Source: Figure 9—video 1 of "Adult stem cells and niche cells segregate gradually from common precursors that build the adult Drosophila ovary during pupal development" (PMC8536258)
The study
The authors use cell lineage tracing, fixed tissue and live imaging of dissected pupal ovaries to ask where the somatic cells of the adult ovary (escort cells, follicle stem cells and follicle cells) come from.

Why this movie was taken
It covers the period around formation of the first egg chamber. An isolated ovary from a pupa 48 h after puparium formation was imaged every 15 min for 14 h 45 min (60 time points; printed clock in hours:minutes) and shown as a 3D reconstruction. All cells carry ubi-GFP, shown in white/grey. An upper and a lower germarium are in view. Other colours were added afterwards and are not reporters: green highlights the most posterior germline cyst of the lower germarium; solid red, pink and yellow mark three tracked cells there. Yellow was tracked only from 5:45, and red could not be reliably tracked after about 10 h. Germline cyst nuclei are larger and paler than somatic ones. Orientation is not stated, but posterior appears to be to the right. No scale bar is given.

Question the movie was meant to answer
How do the germline cyst and the nearby somatic cells move, if at all, relative to each other over this period?

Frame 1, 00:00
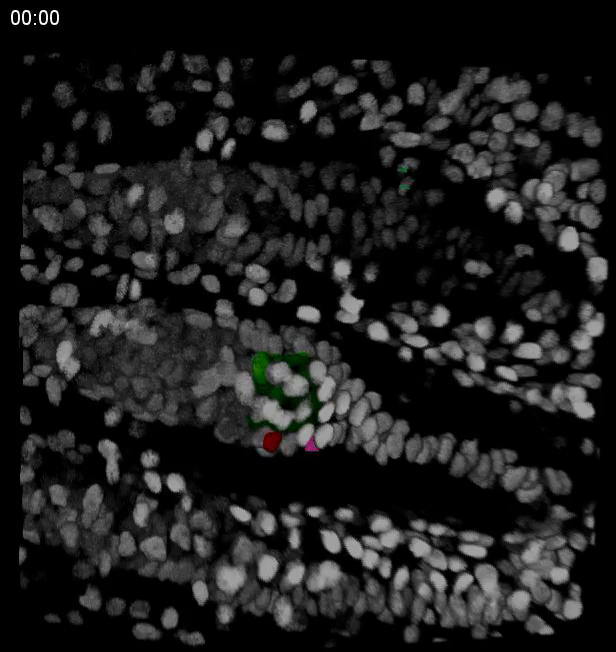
This pupal ovary is building the first egg chambers of its ovarioles. In each germarium, germline cysts, groups of interconnected sister cells, develop among somatic cells. Escort cells support younger cysts. In adults, follicle stem cells renew the follicle cells, which enclose each cyst leaving the germarium as an epithelium. The first chamber must form while these somatic populations are still being set up.

At 48 h the lower germarium appears poised just before that event. Its broad anterior part is packed with pale germline nuclei, and the most posterior cyst sits where it narrows. Bright, compact somatic nuclei lie over and behind this cyst, then taper into a slender stalk a few nuclei wide that extends posteriorly. The red cell lies along the cyst's flank, the pink one by its posterior edge. Flattened nuclei beyond the dark gaps probably belong to the surrounding sheath.

Because ubi-GFP labels all cells, fate must be inferred from position and tracking. The cyst could push posteriorly through the somatic cells, somatic cells could migrate over it, or both could move together. Tracked cells that change order relative to the cyst would separate these options; one frame cannot.

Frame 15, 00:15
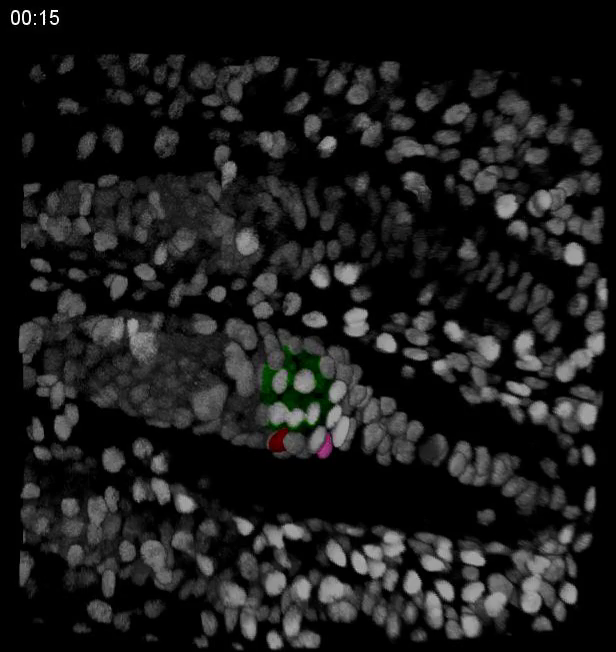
One cell in the stalk behind the cyst has probably entered mitosis. Where slim nuclei were packed side by side 15 minutes ago, a single large, round, dim body now spans the stalk's width. GFP here is concentrated in nuclei, so breakdown of the nuclear envelope would let it spread through a rounded cell and look bigger and fainter. Two small daughter nuclei in the next frames would confirm this; a swelling, dying cell is the alternative. If it is a division, these posterior somatic cells are still proliferating, which could supply cells to cover the first chamber.

The cyst has not measurably moved past its neighbours. The red cell still lies along its flank and the pink one by its posterior edge, with somatic nuclei still capping it behind. The slight posterior shift of cyst and stalk is largely shared by nearby sheath nuclei, so it is mostly whole-tissue drift, and none of the three movement options is yet favoured.

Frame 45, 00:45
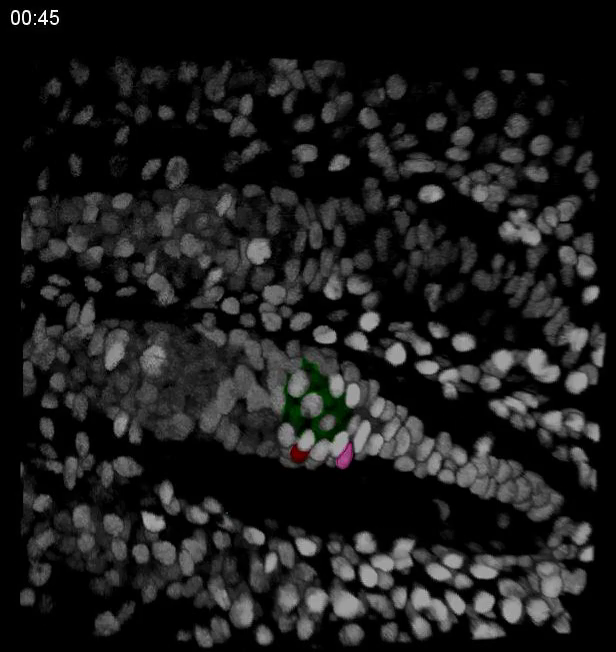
The somatic cell in the stalk behind the cyst has probably finished dividing. Its large, dim body was broader and more uneven at 00:30, and by 00:45 compact, bright nuclei fill that stretch of stalk. Mitotic exit would do this: once nuclear envelopes re-form, GFP concentrates again in the daughter nuclei. Within about 30 minutes, that timing suits mitosis, and no condensed fragments suggest death. I cannot pick out the two daughters among the packed nuclei, so the division remains likely rather than proven.

The cyst and the somatic cells touching it are still moving as one group. The red cell on its flank, the pink cell at its posterior edge and the slim nuclei capping it have all shifted posteriorly by about the same amount as the cyst, keeping their order and spacing. Germarial nuclei farther anterior moved somewhat less, so local stretching or tilting may add to the general drift. Nothing yet shows the cyst passing through its somatic neighbours or those cells migrating over it.

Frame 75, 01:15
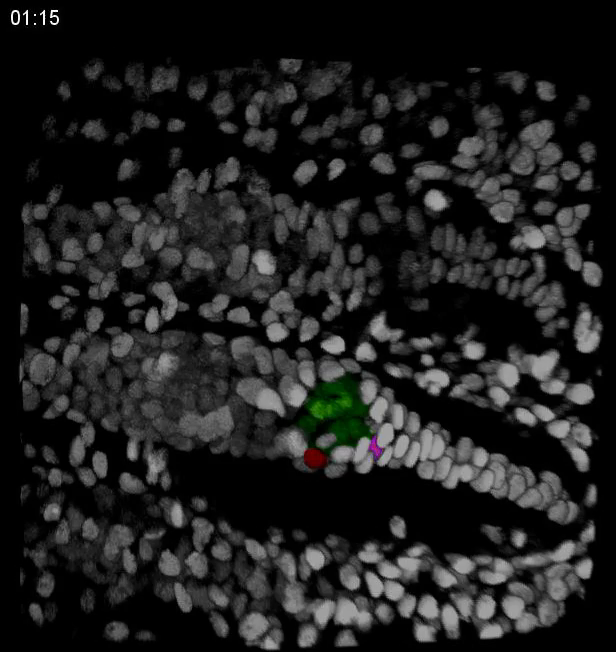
The cyst and its posterior somatic cells are still advancing largely together. The cyst, the red cell on its flank and the slim nuclei behind it have all shifted posteriorly by similar amounts. The pink cell has gone slightly farther and now appears between two somatic nuclei at the cyst's posterior margin. It could be wedging between neighbours, an early sign of rearrangement, but its outline shrank abruptly in the last 15 minutes, so a change in viewing depth is just as likely.

The same caution applies to the cyst's somatic cover. Several somatic nuclei lay over the cyst until 01:00, and by 01:15 most are gone, exposing broad masses that are probably germline nuclei. Such a sudden loss, with other surfaces changing across the tissue, suggests a shifted plane of view rather than cells withdrawing.

Just behind the cyst, somatic nuclei lie side by side, elongated across the stalk, consistent with tightly packed, perhaps intercalating cells. No exchange of neighbours can be followed yet.

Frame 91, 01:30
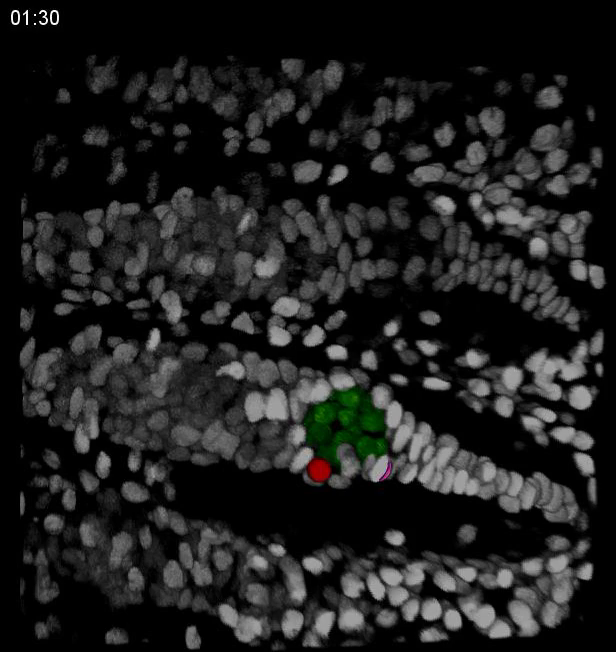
The most posterior germline cyst now reads as a coherent cluster of about ten rounded nuclei, with compact somatic nuclei around its visible margin and few over its face. That suits a multi-cell cyst, probably of 16 cells with some hidden, beginning to be framed by prospective follicle cells. The clearer view comes largely from the shifting viewing depth, so it does not show that the cyst grew or shed its cover.

The cyst's posterior edge has advanced slightly more than the nearby sheath nuclei, while the red cell kept pace with the sheath, but so small a difference could reflect the changed view. The pink cell now lies at the cyst's posterior corner, nearer the flank and mostly hidden behind another somatic nucleus. That weakens the wedging idea: its shrunken outline is better explained by being covered.

The stalk somatic cells remain stacked crosswise, still closing off the cyst's posterior side, with no neighbour exchange I can follow.

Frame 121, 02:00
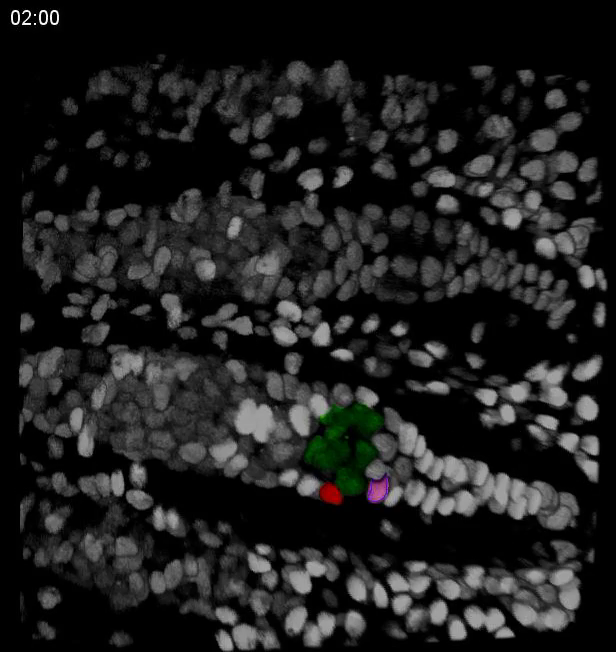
The stalk behind the cyst now shows its internal arrangement: somatic nuclei, flattened and stacked crosswise, form two files that flank a dark gap near the cyst and converge farther posteriorly. A few rounder, dimmer nuclei lie where the files meet the cyst; they are either deeper somatic cells or unmarked germline nuclei. The gap appeared over two frames while the surface of the cyst also changed, so this is more likely a deeper view into the stalk than cells parting to admit the cyst.

The cyst has not advanced into that space. Its posterior edge has stayed almost level, so its small lead at 01:30 did not continue, while cyst and tracked cells shifted sideways together, as if the germarium tilted. The pink nucleus is largely visible again at the posterior corner, confirming that it had been covered. The red cell lies slightly farther posteriorly along the flank and closer to the pink one, a possible slide over the cyst, but the cyst's altered outline makes this uncertain.

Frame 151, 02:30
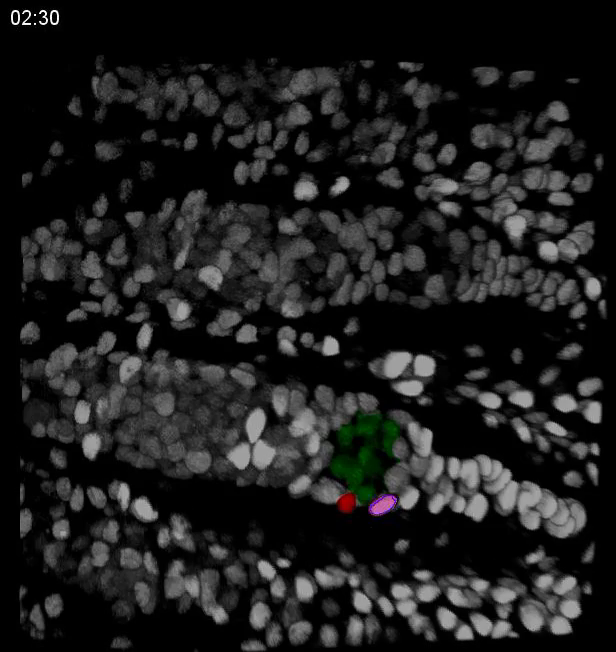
The cyst and the somatic cell at its posterior corner show the first hint of sliding past one another. The cyst and the somatic nucleus just behind the pink cell both moved posteriorly, but the pink cell hardly advanced. It turned from standing across the germarium to lying lengthwise against the cyst's flank, so the cyst's posterior edge now extends beyond it. This is what a cyst moving into the somatic cells behind it would produce, and a cell spreading along a cyst as a future follicle cell might reorient this way. The lag is less than one nuclear length and needs to persist.

The red cell roughly kept pace with the cyst, so its possible posterior slide at 02:00 did not continue; it stays anterior to the pink cell, though nearer.

Round, dim nuclei still lie behind the highlighted cyst. Their paleness leaves open whether they are somatic cells or germline nuclei that were not marked. The gap in the stalk is now hidden by crowded bright nuclei, supporting a change in viewing depth rather than a space opening for the cyst.

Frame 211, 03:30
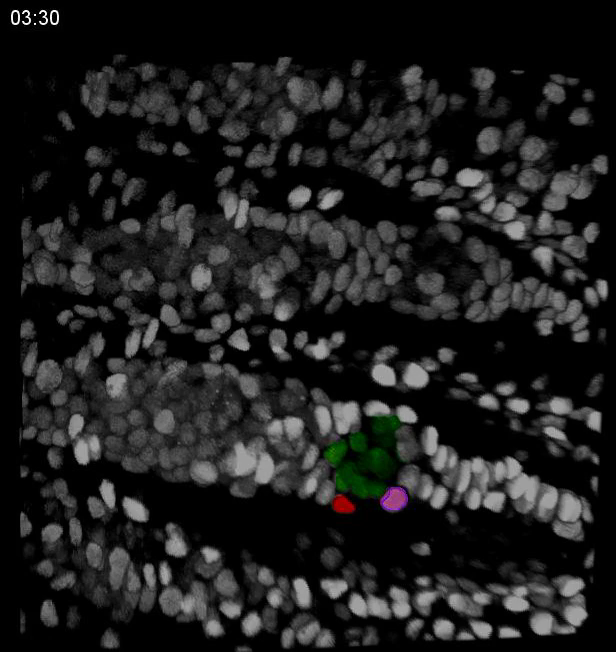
The most posterior cyst is not advancing into the stalk, and the sliding suggested at 02:30 has not persisted. The cyst's posterior edge is nearly level with where it was, and the stalk behind has hardly moved. The pink cell instead regained its lead early in the interval and sits at the posterior corner again, about level with the highlighted edge. Its earlier lag was therefore probably a temporary shift or turn.

From 02:45 the red and pink cells drew steadily apart, by roughly one nuclear width, as the red cell slipped back along the flank. The germline may be spreading between them, or the two cells may be repositioning independently; order is unchanged.

The pink nucleus turned from lengthwise to oblique, then looked rounder. It may be seen end-on or rounding before division, but no daughters are visible. Large, dim nuclei still lie between the highlighted cyst and the bright stalk nuclei. They are large and pale enough to be germline, so where the germline ends and its somatic cap begins is uncertain here.

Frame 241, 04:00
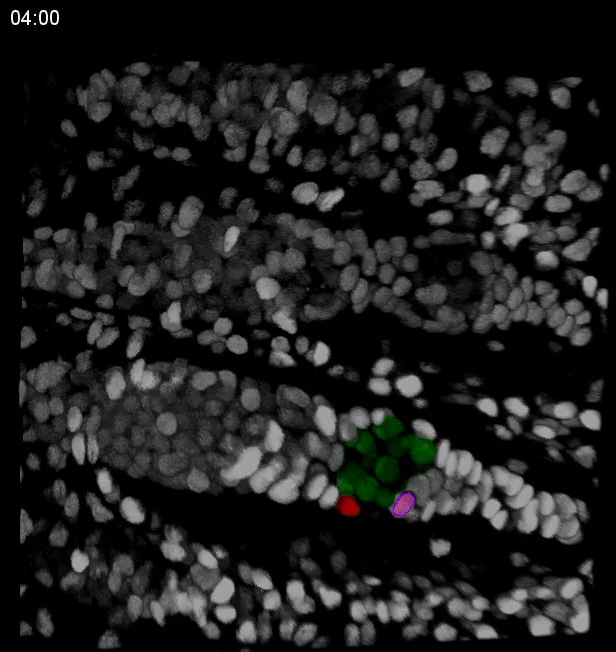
The cyst now reaches the first bright, crosswise nuclei of the stalk on one side of the germarium, but much of this apparent advance is a change in identification. A large, dim nucleus that was left out of the highlighted cyst at 03:30 holds nearly the same place at 03:45, now marked as germline. The unmarked dim nuclei behind the cyst therefore probably included germline. Round, dim nuclei, still probably somatic, cap the cyst only on the pink cell's side.

From 03:45 to 04:00 this germline nucleus and the adjoining stalk cells shifted posteriorly together, so the cyst has not clearly entered the stalk. The red and pink cells moved a little less, a lag below half a nucleus that tilting could produce.

The pink nucleus is oval and oblique again, with no sign of division, so its roundness probably reflected turning. It still lies at the cyst's posterior corner, and the wider gap to the red cell persists.

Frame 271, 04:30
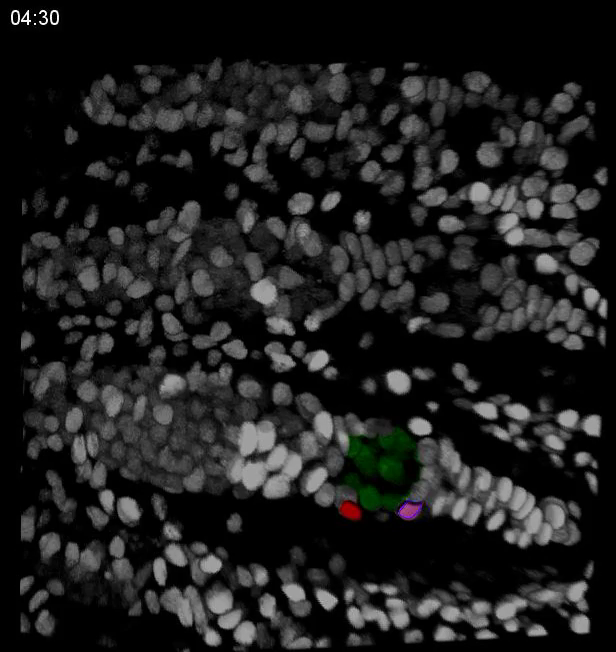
The cyst still sits anterior to the stalk, with no sustained entry into it, but its posterior limit cannot be fixed. Round, dim nuclei form a nearly continuous row between the highlighted cyst and the stalk's bright, crosswise nuclei. Some may be prospective follicle cells and others germline: the large nucleus marked as germline at 04:00 has dropped out of the highlighted cyst, and a similar dim nucleus sits near its former place. Neither the advance at 04:00 nor the cyst edge's apparent retreat now is therefore reliable evidence of movement. Sheath nuclei shifting in different directions, and the two stalk files reappearing around a dark gap, also point to a changed viewing depth.

The pink cell stays at the cyst's posterior corner, moving posteriorly slightly more than the red cell while the cyst's edge beside it keeps pace. Its nucleus now tapers and lies more along the cyst, perhaps fitting itself to the surface, but it has wavered before. Neither tracked cell has changed order relative to the cyst, so 4.5 hours in, no sustained sliding is established.

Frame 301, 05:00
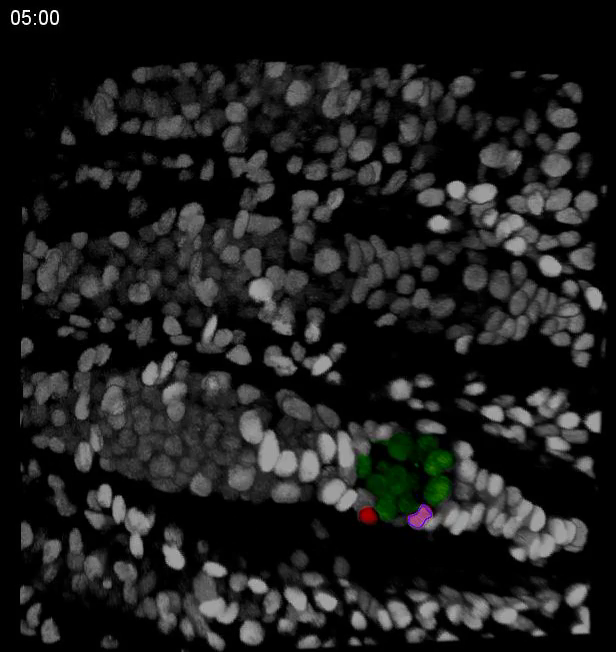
The most posterior cyst now appears to reach further toward the stalk than its earlier outline suggested, but most of this is re-identification rather than travel. Two large nuclei newly marked as germline fill its posterior end at 05:00, and similar large, dim nuclei already lay in nearly the same places, unmarked, at 04:45. The dim nuclei of uncertain identity at 04:30 therefore probably included germline. Bright stalk nuclei now lie almost directly against this end, with only a few dimmer somatic cells between.

With these nuclei included, the cyst extends roughly one nucleus beyond the pink cell, which therefore sits beside its posterior part rather than behind it. The pink cell itself barely advanced after 04:45, while the red cell drew slightly closer to it. That would fit the germline sliding past the pink cell, but needs to persist under consistent marking. The pink nucleus has become waisted, perhaps squeezed between neighbours; two daughters are not evident.

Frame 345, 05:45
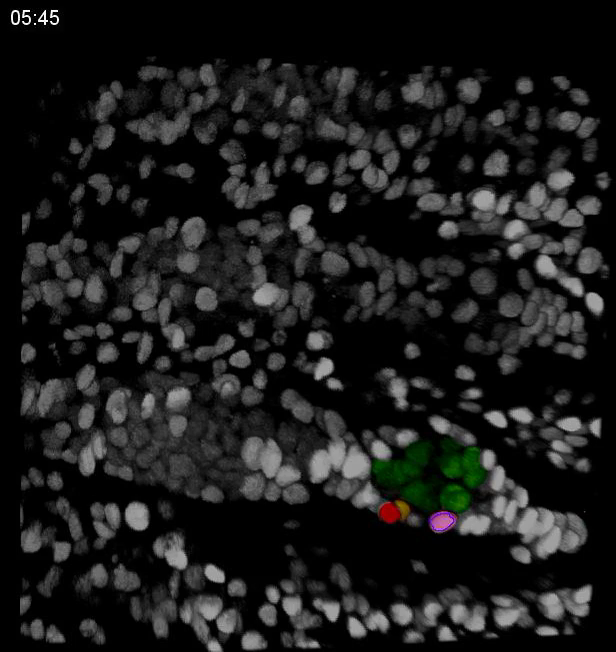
The cyst and the somatic cells touching it are advancing as a unit. Between 05:00 and 05:45, the red and pink cells and the bright stalk nuclei beside the pink cell each moved posteriorly by roughly one somatic nucleus. Germline nuclei recognisable throughout moved slightly less, while nearby sheath and distal stalk nuclei hardly moved. This is therefore not just whole-ovary drift; the stalk may be compacting, though tilt could contribute.

The pink cell kept pace with the germline, so the sliding suggested at 05:00 is not supported. The cyst's further posterior reach on the opposite side largely reflects nuclei newly marked as germline, where an unmarked large nucleus already lay at 05:30.

The pink nucleus passed from waisted through bent to a single smooth oval, lying more lengthwise along the cyst, so its waist reflected deformation rather than division. The yellow cell, tracked from now, lies between red and pink, against the red cell; its appearance marks the start of tracking, not a birth, and adds a third reference point along this flank.

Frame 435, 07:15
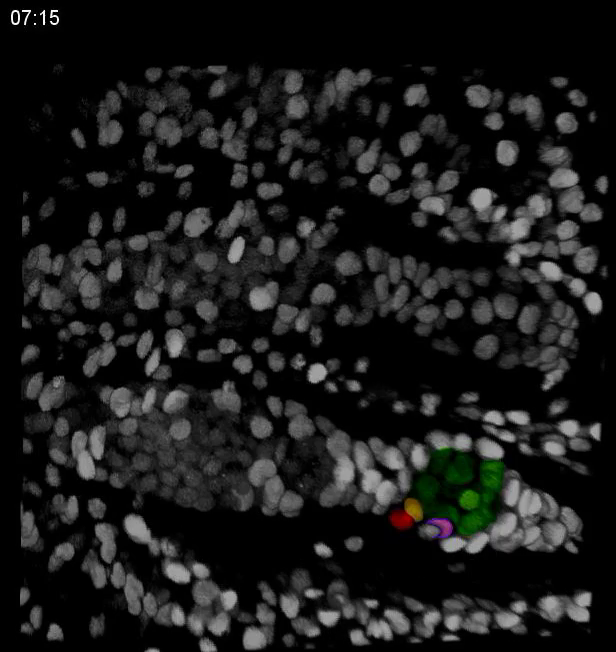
The cyst is now moving posteriorly past somatic cells, giving the best evidence so far for sliding. Its posterior edge advanced by almost one somatic nucleus, mostly after 06:15, while the pink cell made no net advance. Once beside the cyst's posterior half, the pink cell now lies anterior to its middle. Nearby sheath nuclei barely moved, making drift an unlikely cause, so the unit-like advance at 05:45 no longer describes this flank.

Two bright stalk nuclei that lay just behind the cyst on the pink cell's side now flank its posterior end. The stalk behind has become crowded, with several nuclei abreast, but it reaches the posterior limit of the field, so its apparent end cannot show whether it shortened. The germline is probably moving in among these cells, which would place them to become follicle cells.

The red and yellow cells advanced about half as far as the cyst's leading edge, narrowing their gap to pink, so somatic cells move differently. Red now sits at the cyst's anterior corner, but the marked anterior edge fluctuated too much to prove that it was overtaken.

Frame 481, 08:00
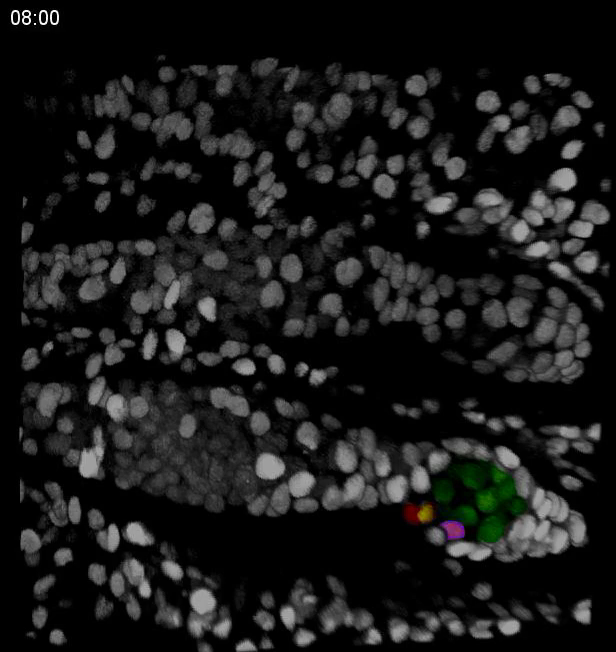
The germline cyst is still moving posteriorly into the somatic cells behind it, so the sliding seen by 07:15 has continued, though more modestly. Several germline nuclei recognisable throughout advanced by a little under one somatic nucleus. The pink cell covered about two-thirds of that distance, and the bright somatic nuclei just behind it on the same flank less than half. Somatic nuclei now line both of the cyst's flanks and crowd behind it; the stalk still runs to the limit of the field, so its length cannot be judged.

Somatic cells on the opposite flank and at its anterior margin kept pace with the cyst. The germline is probably shearing past one side while carrying other neighbours along, though slight rotation could produce the same asymmetry.

The red and yellow cells lagged slightly, leaving yellow just anterior to the cyst, where it had overlapped its edge. That would suit cells being left outside the first chamber, but the change is small. Among the somatic cells anterior to the cyst, a broad, dim body appeared at 07:45 and persists, probably a cell in mitosis. The cyst's furthest reach includes a small nucleus that was unmarked at 07:45, so I discount that part.

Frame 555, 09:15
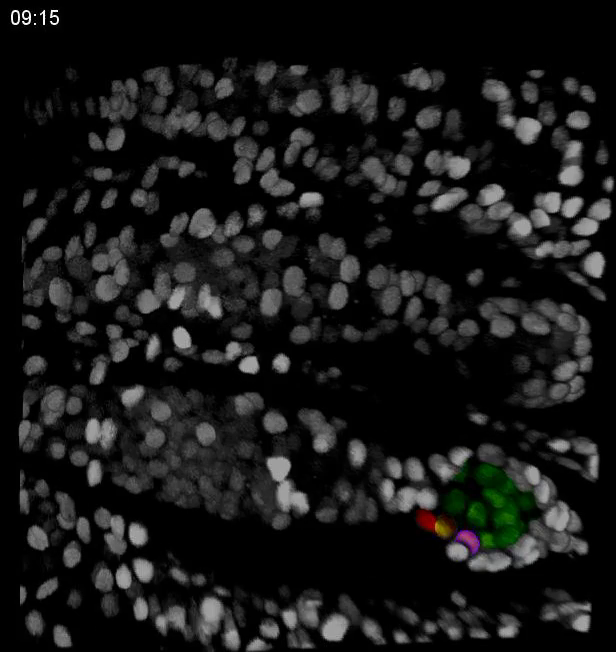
The germline cyst and its flanking somatic cells have returned to moving mainly together. Recognisable germline nuclei and the pink cell each moved posteriorly by roughly two-thirds of a somatic nucleus, the pink cell mostly after 08:45. The anterior germarium shifted posteriorly by a similar amount to the cyst, so much of this is shared travel. The sliding past pink has therefore paused. Bright somatic nuclei now line the cyst's posterior side and both flanks in a nearly continuous band, as expected if former stalk cells are becoming its follicle cell cover, though fate is not labelled.

The dim body anterior to the cyst gave way to two small, dim nuclei at 08:15, probably daughters, so somatic cells there are still proliferating. The yellow cell advanced about one nucleus, drawing away from red and back alongside the cyst's anterior corner. This weakens my 08:00 suggestion that it was being left outside the chamber. Pink looks crescent-shaped because a neighbouring nucleus partly covers it.

In the upper germarium, a ring of somatic nuclei now surrounds a few dim, probably germline nuclei. A deeper view probably exposed this arrangement, which resembles a cyst already largely enclosed.

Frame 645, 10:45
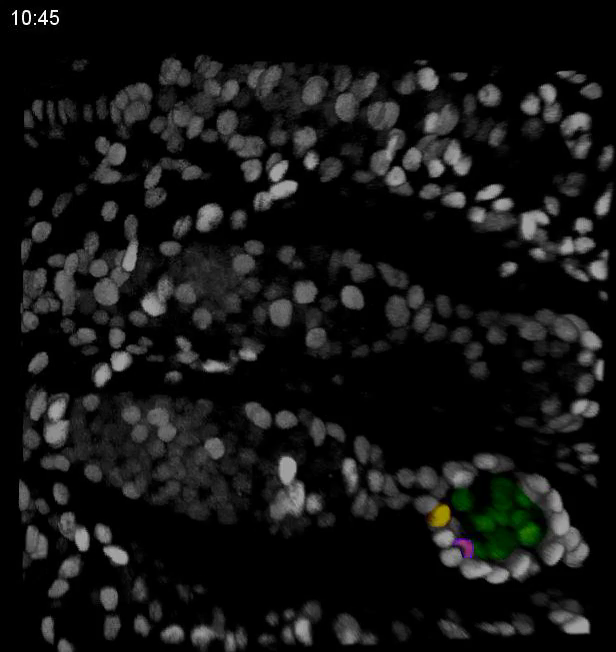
The first egg chamber is taking shape: the cyst is now framed by an almost continuous, mostly single row of somatic nuclei along both flanks and posteriorly. What remains in view of the tapered stalk is a rounded cap one to two nuclei deep. Former stalk cells are probably rearranging over the germline as prospective follicle cells, although a shifted viewing depth may sharpen the ring. The cap lies at the posterior limit of the field, so a stalk remnant beyond it could be out of view.

Sliding has resumed on the tracked flank. The cyst crept posteriorly by about half a somatic nucleus, unevenly, while pink and yellow slipped slightly anteriorly. Pink now lies beside the cyst's anterior half. Yellow, partly covered until 10:15, sits just anterior to the cyst, where a narrow somatic bridge meets the germarium. Its return alongside the cyst at 09:15 was therefore temporary, and it may become an anterior follicle cell or remain outside; position alone cannot decide. Red is no longer marked because tracking became unreliable, so its disappearance does not indicate death.

